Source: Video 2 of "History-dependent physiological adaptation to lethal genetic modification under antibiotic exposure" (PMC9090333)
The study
The authors use a light-activated Cre recombinase (PA-Cre) to cut a chloramphenicol resistance gene out of the chromosome of E. coli at a chosen time, and follow single cells for many hours in a mother machine (a microfluidic device with narrow growth channels) to see how they respond.

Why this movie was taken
It is an example from the experiment in which blue light is given while the drug is present. Strain YK0083 carries loxP-flanked mcherry-cat, which encodes the resistance enzyme CAT fused to mCherry. Single panel, one growth channel; the cells at the closed end were the ones tracked. Phase contrast is grayscale; mCherry-CAT fluorescence is red. M9 minimal medium with 15 µg/mL chloramphenicol flows from the beginning, a dose expected to inhibit cells lacking the gene. Blue light is on from -30 to 0 min, marked "+ BL". The printed clock runs from -188 to 8096 min. Scale bar 5 µm.

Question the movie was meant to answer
After blue light under continuous chloramphenicol, what happens over time to the red signal and to the growth and division of the cells?

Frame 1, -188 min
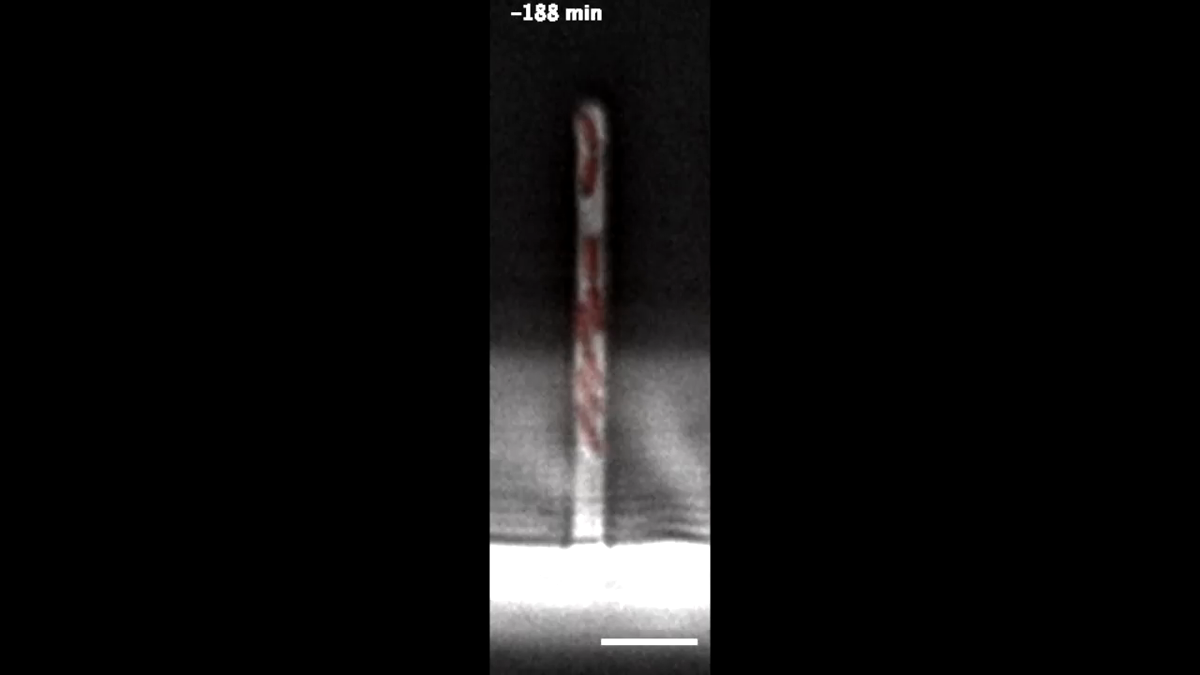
The cells here are *E. coli* living on a working resistance gene: each makes CAT, an enzyme that acetylates chloramphenicol so the drug can no longer bind the ribosome and block peptide elongation. Because CAT is fused to mCherry, the fluorescence reports how much of the enzyme a cell carries. The cells lie in a dead-end channel fed by drug-containing medium through its open mouth; normally, growth pushes the outer descendants into the flow, while the cell at the closed end stays and can be followed for generations.

At this point, about two and a half hours before blue light, the gene should still be intact. The cell at the closed end and those nearer the mouth all carry mCherry-CAT, consistent with a resistant population, though a single frame cannot show that they are growing. They do not yet fill the channel: there is a gap behind the innermost cell, and the stretch by the mouth is empty.

Blue light will activate PA-Cre to recombine the loxP sites and excise *mcherry-cat*. That removes the template but not the existing protein, which should then be diluted by growth and division. The test is whether cells stop growing as this inherited protection thins out, or find a way to continue.

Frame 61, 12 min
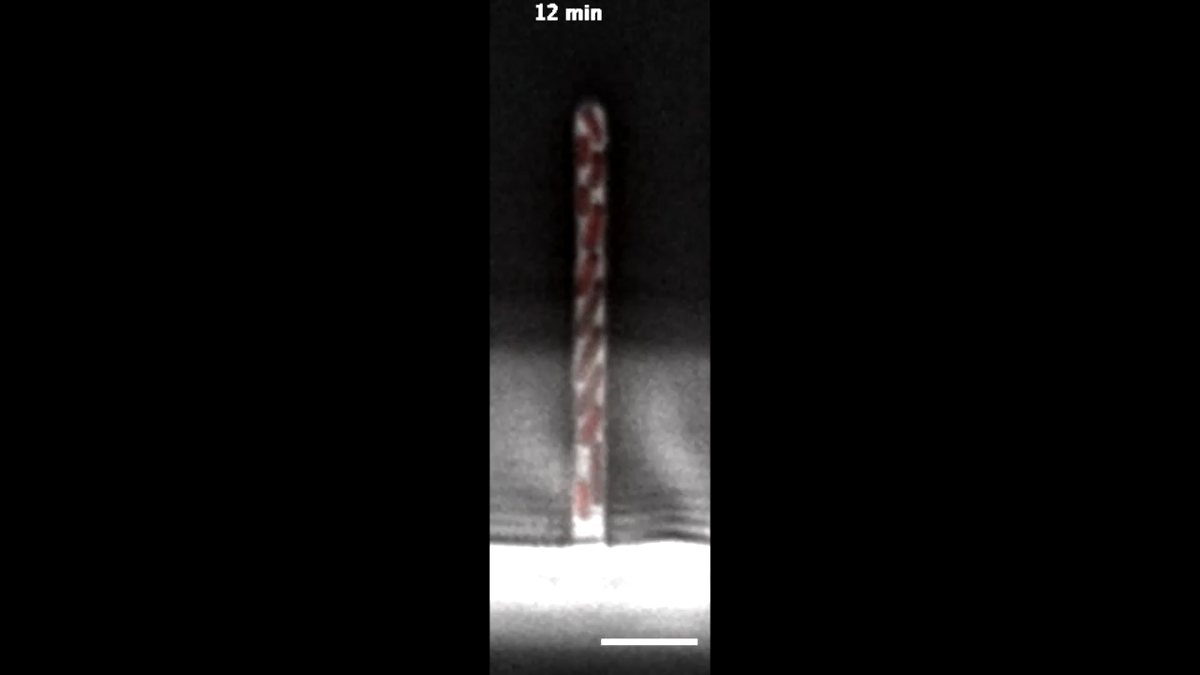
The cells grow and divide in chloramphenicol, showing that CAT is protecting them. Before the light, the gap behind the innermost cell closes and the column lengthens until it reaches the mouth by -56 min. By 12 min many short rods, some overlapping side by side, occupy what a few cells held at the start. The small space at the mouth does not mean growth has stopped, since outer cells there are probably lost to the flow.

Blue light came on at -30 min and ended 12 min ago; the field-wide glow during it is stray light, not a burst of mCherry-CAT. PA-Cre has probably recombined the loxP sites in at least some cells, but the excision itself is invisible. Every clearly visible cell still carries mCherry-CAT, as expected: the mRNA should decay within minutes, whereas the stable protein must be diluted over generations. A cell that has lost the gene would therefore still look, and for now be, resistant.

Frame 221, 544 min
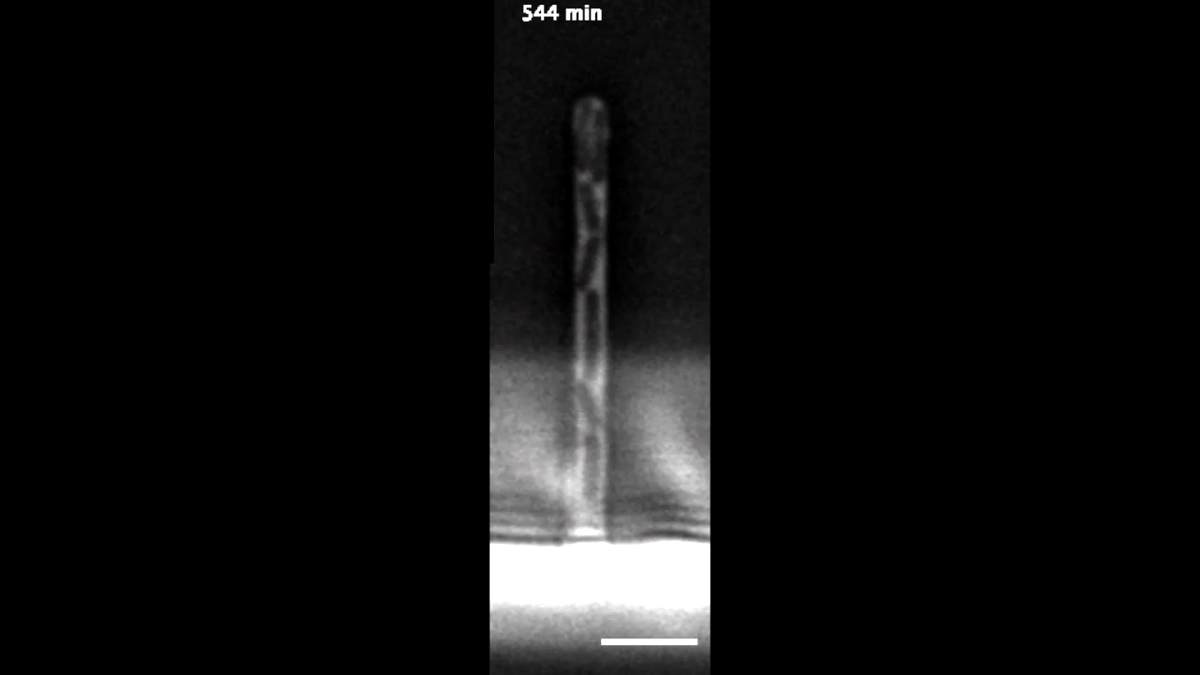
The cells spend their inherited CAT but keep growing on what is left. mCherry-CAT stays near its starting level until about 100 min after the light, then falls by half roughly every hour, to about an eighth by 280 min. The small remainder fades more slowly into background by about 550 min. This fits excision of the gene followed by dilution of a stable protein over a few divisions. Bleaching alone is unlikely, because a group of cells near the mouth stays bright beside dim neighbours: three or so at 144 min, one at 196 min, none by about 230 min. They probably kept the gene, or lost it later, and left with the flow.

Growth continues while the signal vanishes. The column repeatedly lengthens toward the mouth and loses its outermost cell, and between about 410 and 480 min the inner cells elongate fast enough to double in roughly 3 h, with a new boundary appearing among them. That is slower than the roughly hourly dilution, as expected if chloramphenicol now reaches more ribosomes. Many rods are longer than at 12 min, so division is starting to lag. All stay intact and dark, with no obvious lysis, as expected from a drug that mainly stalls translation. Undetectable fluorescence does not mean zero CAT, so whether growth stops is still open.

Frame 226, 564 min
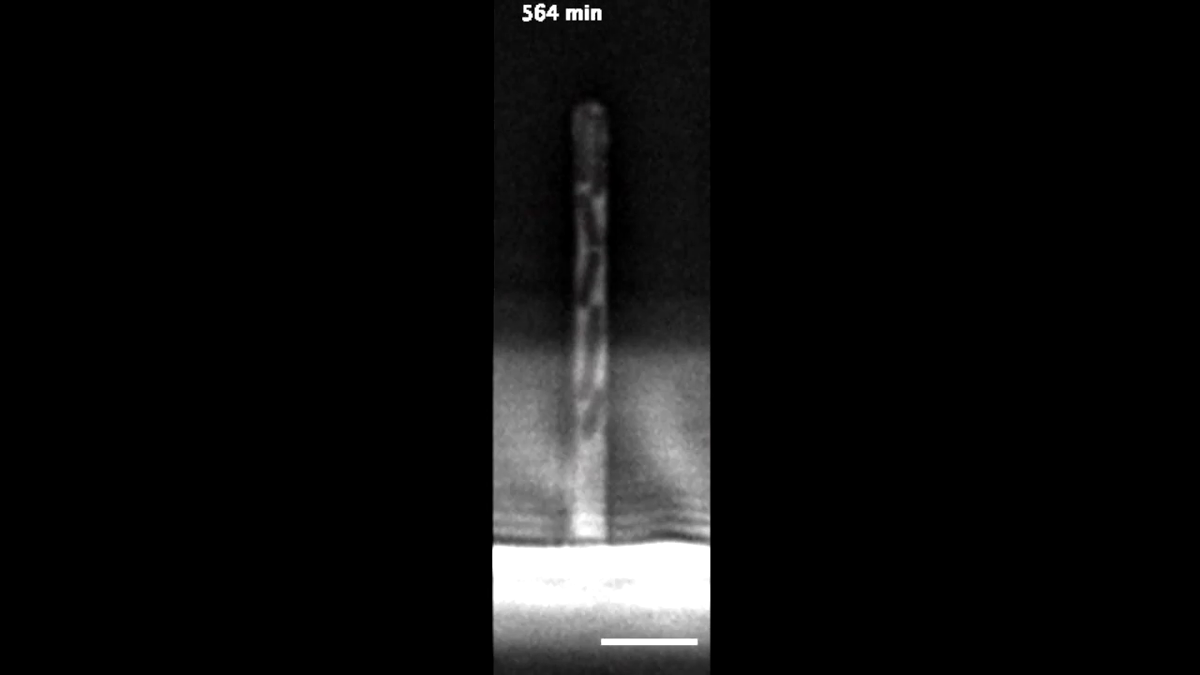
The outermost cell has left the channel, while the cells that remain are still elongating slowly. The rod that lay next to the mouth at 544 min is gone 20 min later, leaving clear medium there. It was probably carried off by the flow, since no remnant suggests lysis, and 20 min is too short for its neighbours to refill the space.

The other rods keep their order, but the boundaries between them shift toward the mouth by about 0.4, 0.6 and 0.7 µm, more the farther they lie from the closed end. Sliding alone would move them equally, so the cells between the closed end and the outer rods are probably lengthening, at a pace that would double them in roughly 3 h. The measurement is small enough that some drifting cannot be excluded. None visibly divides or regains mCherry-CAT. This fits translation that is slowed, but not stopped, as chloramphenicol meets less and less CAT.

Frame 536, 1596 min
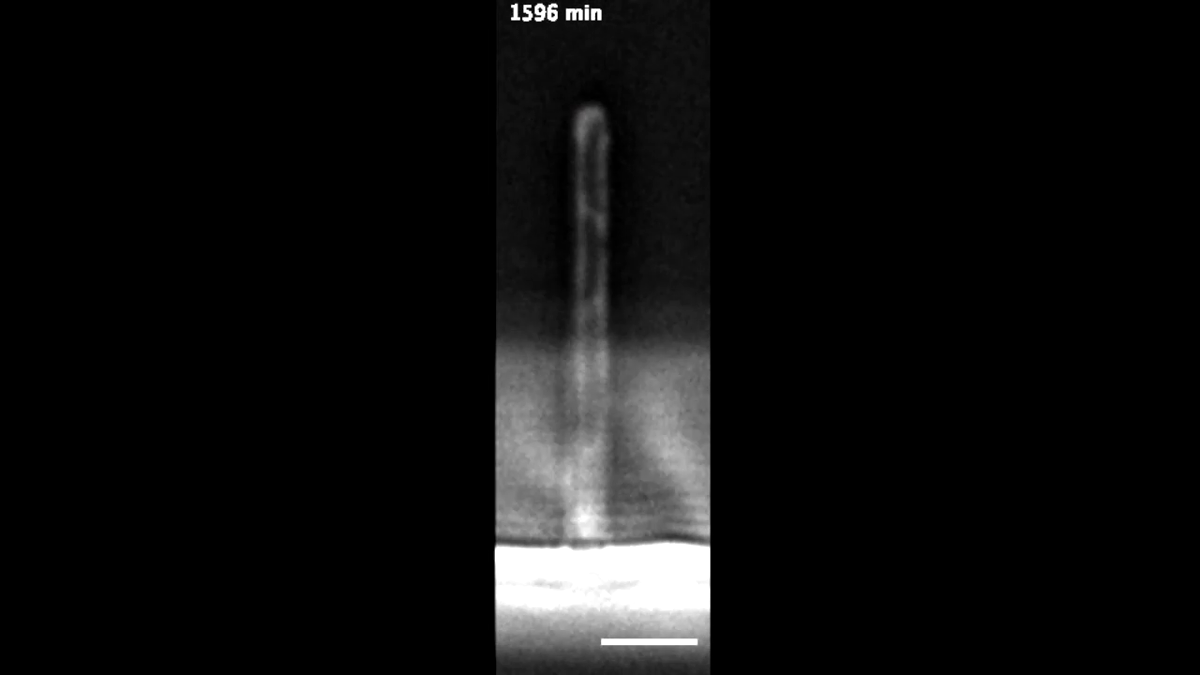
The cells go on growing for hours after mCherry-CAT has faded, and only then slow almost to arrest. Between about 650 and 850 min the two innermost rods together lengthen from roughly 7 to 12 µm, a doubling time of 4-5 h. Outer cells are pushed to the mouth and lost at about 660, 780, 910 and 1040 min, and each time the column refills, so export is still matched by growth.

At about 1010 min a new boundary appears across the innermost rod, by then about 7 µm long, and persists, leaving daughters of roughly 4 and 3 µm. At least one division is therefore completed long after the visible enzyme is gone.

The decline then deepens. From 1100 to 1410 min the outer boundary of the second rod creeps only about 0.7 µm, a doubling time of more than a day and a half. By 1596 min the inner boundaries lie more than a micrometre farther out; some elongation is likely, but the innermost rod begins to draw back from the closed end, so sliding contributes.

mCherry-CAT does not return, which argues against takeover by cells that kept the gene. The gradual slowing fits loss of the last residual CAT, leaving a small fraction of ribosomes free of chloramphenicol. The rods stay intact, and no recovery is established.

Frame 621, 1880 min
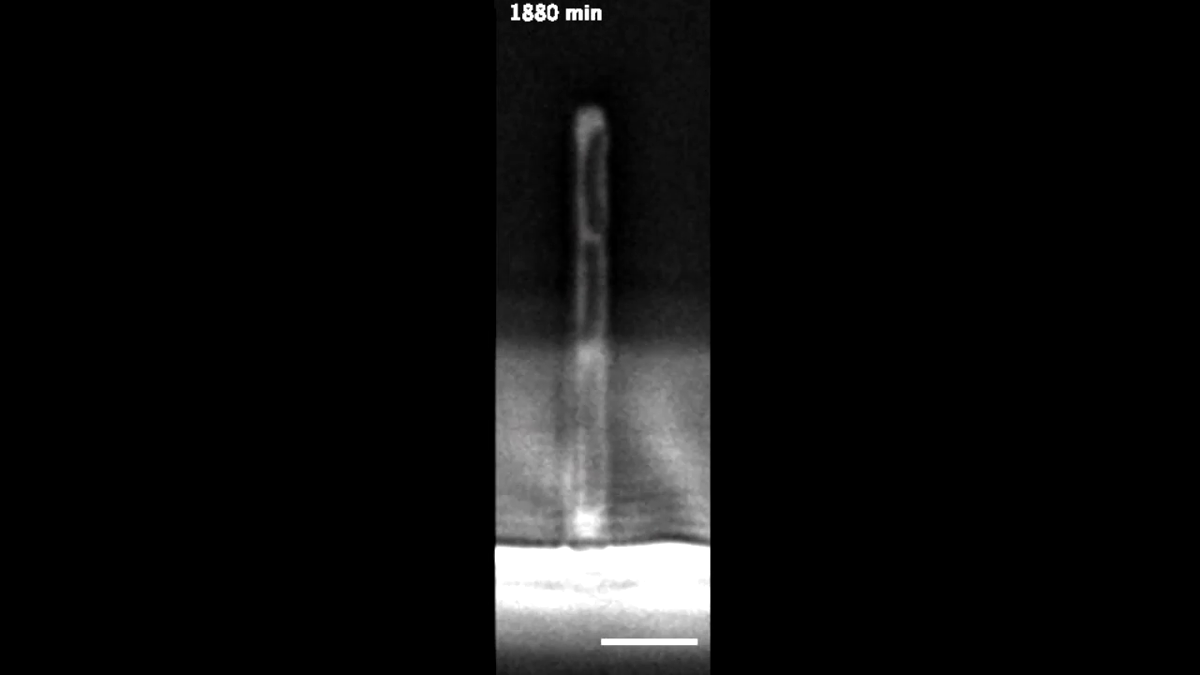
The cells are still alive enough to lengthen a little, but growth is fitful and far below the rate before the light. The boundary between the two innermost rods moves about 1 µm toward the mouth by 1644 min, then stays put for almost four hours. A steadily elongating cell would keep pushing it, and the innermost rod draws back from the closed end by several tenths of a micrometre during the same step, so the step combines some elongation with sliding.

The outer cells give better evidence of growth. While that inner boundary holds still, the second rod's outer end creeps a few tenths of a micrometre outward, and from 1744 to 1880 min the outermost cell advances into the clear space by the mouth. With no obvious gap opening between them, slow elongation is likely, though sliding is not excluded.

No division is visible and mCherry-CAT remains undetectable. Translation is probably limited to the few ribosomes escaping chloramphenicol, so cells can add length without yet showing sustained recovery.

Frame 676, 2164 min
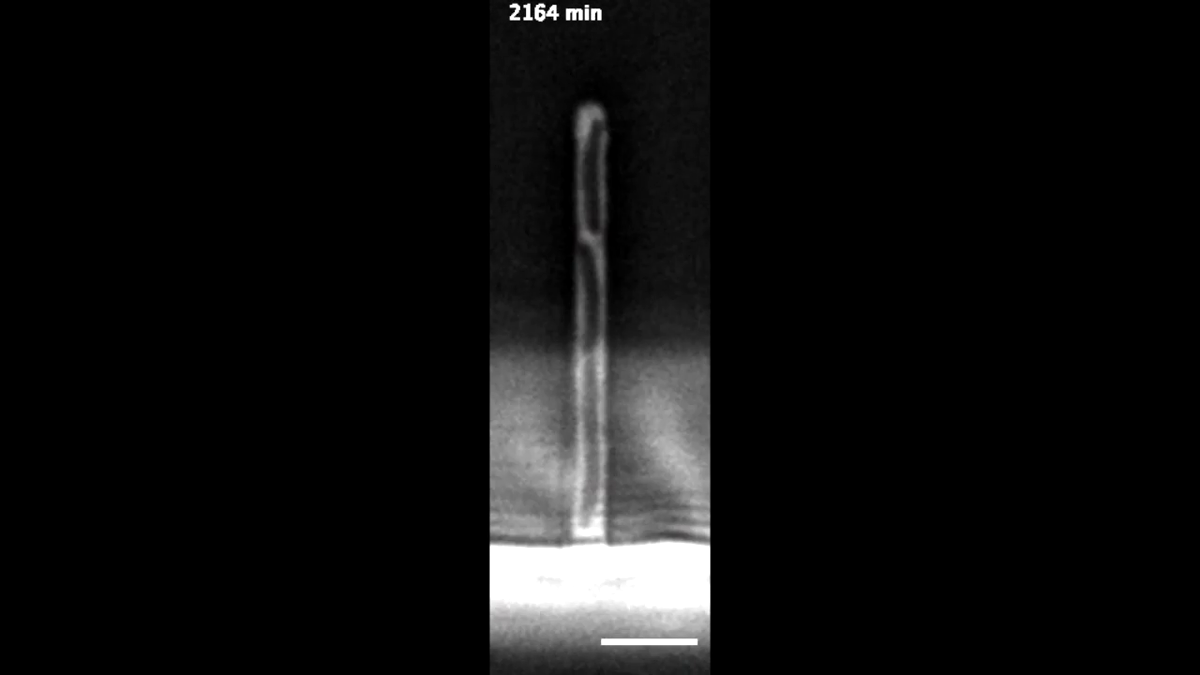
The surviving cells are still close to arrest: they stay intact and may add a little length, but none shows sustained growth. Until 2044 min, the boundary between the two innermost rods creeps only about 0.3 µm toward the mouth, and the second rod's outer end moves with it. By 2164 min most of that advance has reversed, so sliding explains it better than steady elongation.

The outermost cell now appears as one rod of roughly 9 µm, with no clear septum and its outer pole almost at the mouth. It may have lengthened, but the record skips two hours between 2044 and 2164 min and the image is sharper afterwards, so focus could account for much of the change. The pale stretch I called clear space may have held an out-of-focus cell, which weakens my earlier evidence for outward growth.

Without visible mCherry-CAT, chloramphenicol probably still blocks most ribosomes. The long outer rod suggests that division is lagging behind elongation, though a faint septum could be missed.

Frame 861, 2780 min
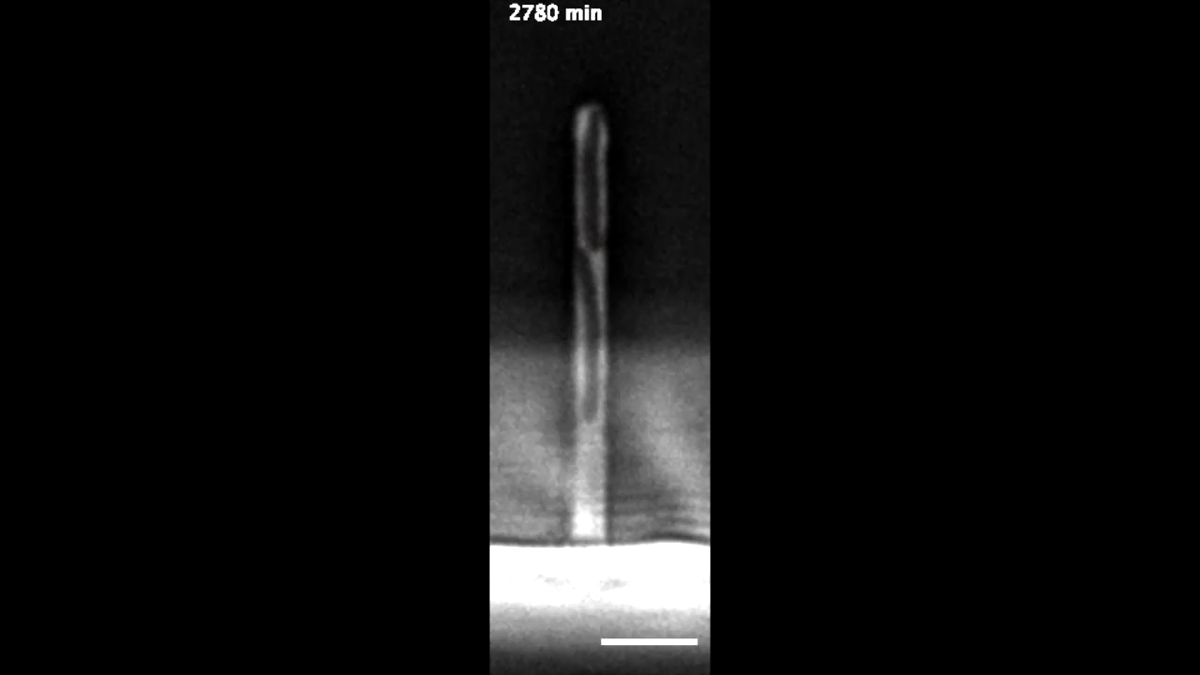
The two remaining cells leave their near-arrest and elongate steadily in chloramphenicol without visible mCherry-CAT. The second rod gives the clearest evidence: until 2680 min its inner end stays almost still while its outer pole advances by 0.5-0.6 µm every 100 min. It lengthens from roughly 6 to 9 µm by 2780 min, which sliding cannot explain. The innermost rod grows less, from about 6 to 7 µm, with its inner pole moving into the space at the closed end and, late on, its outer pole moving toward the mouth.

The outermost cell slides toward the mouth, opening a gap of more than a micrometre behind it, and is gone by about 2410 min, probably into the flow.

Neither survivor shows a clear septum, so division still lags behind growth. Translation has probably partly recovered. In other work, *E. coli* raises its ribosome content under chloramphenicol [PMC13622061]; similar remodelling could help here, but residual CAT or drug efflux remains possible.

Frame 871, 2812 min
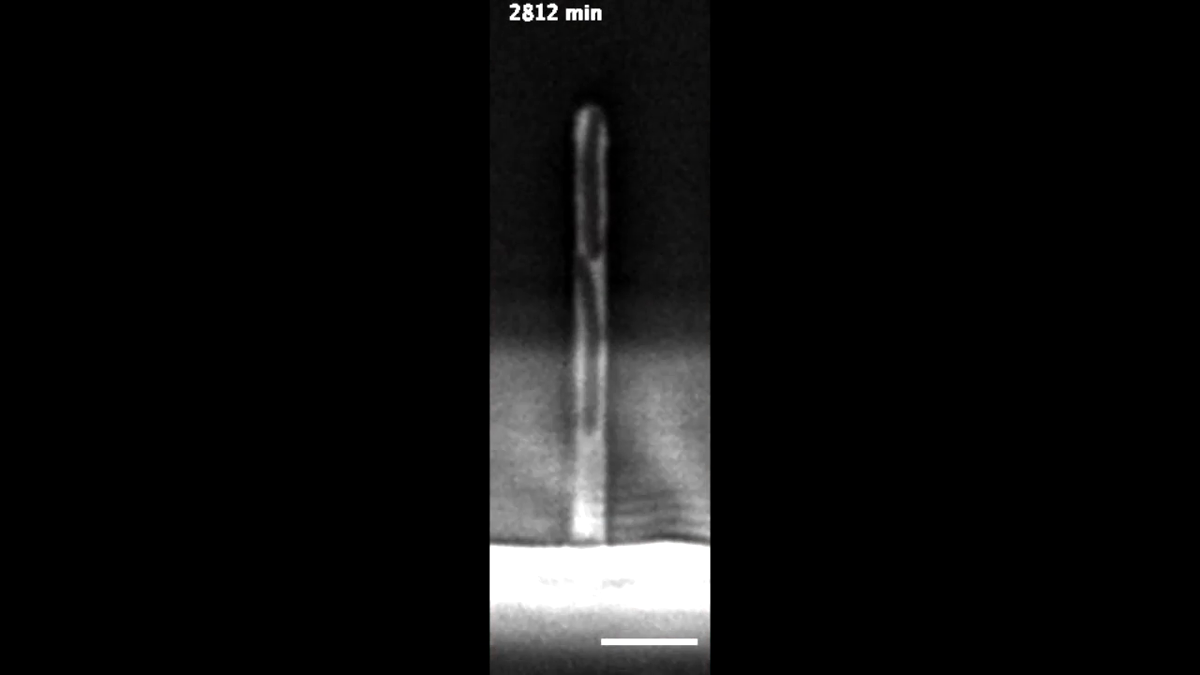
The two survivors keep elongating, and the innermost rod now seems to contribute more of the growth. Over 32 min its outer pole moves about 0.4 µm toward the mouth while its inner end shows no obvious retreat from the closed end. Having already grown into the space there, it can probably extend only outward now, pushing its neighbour along. The second rod's outer pole advances about 0.6 µm, so most of that shift is probably this push, with perhaps 0.2 µm from its own elongation. The closed end is too indistinct to exclude some sliding of the pair, and the interval is too short to establish that growth is speeding up.

Neither rod shows a clear septum, and mCherry-CAT remains undetectable. Translation in chloramphenicol is therefore enough to support added length, but recovery of the division cycle is not yet visible. Nothing here identifies how the ribosomes escape the drug.

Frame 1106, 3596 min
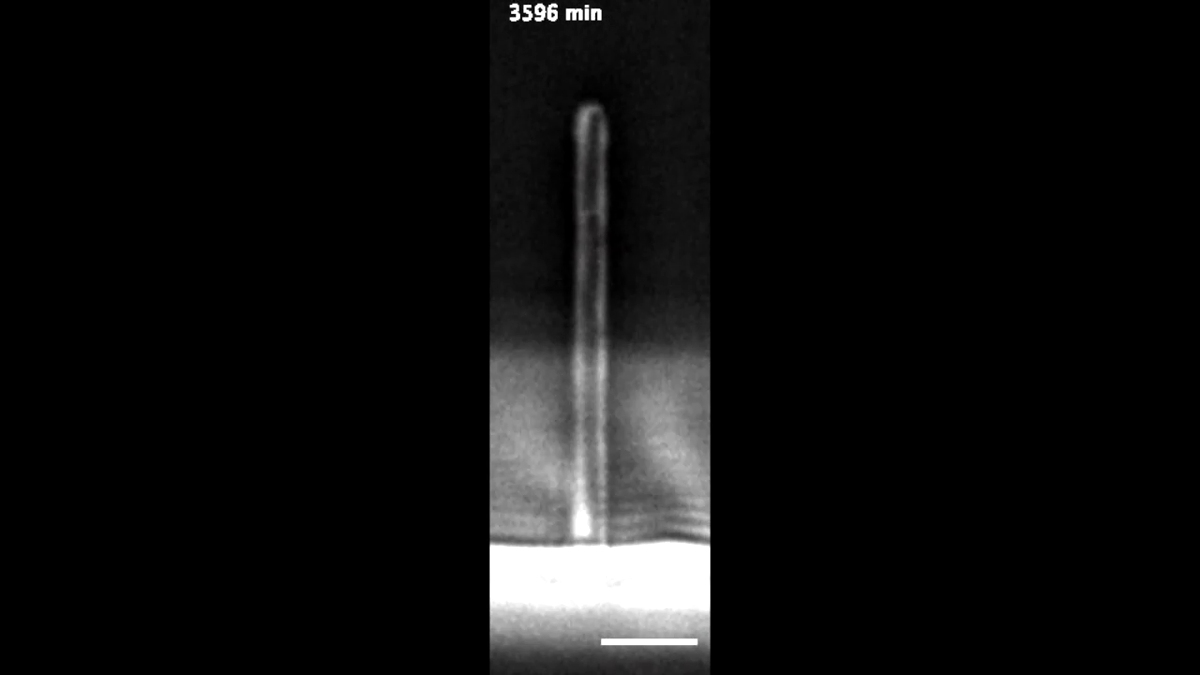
The innermost cell has recovered enough to grow continuously and divide in chloramphenicol, still without visible mCherry-CAT. Anchored at the closed end, it lengthens from about 7.5 µm at 2812 min to 14 µm at 3328 min, pushing its neighbour outward. That neighbour also elongates, reaches the mouth and is gone by about 3410 min, presumably into the flow.

At about 3445 min a new boundary crosses the innermost filament and persists to 3596 min, so it probably marks a division. The division is strongly unequal, leaving about 4 µm at the closed end and 13-14 µm outside. In other work, *E. coli* filaments often divide off-centre because Min oscillations allow several septum sites.

Both products keep growing: the inner one gains about 1 µm, and the outer pole nears the mouth. Combined length doubles in roughly 8-9 hours, slow but sustained, suggesting that translation now supplies enough protein for growth and at least one septum. Whether remodelled ribosomes, residual CAT or efflux makes this possible remains unresolved.

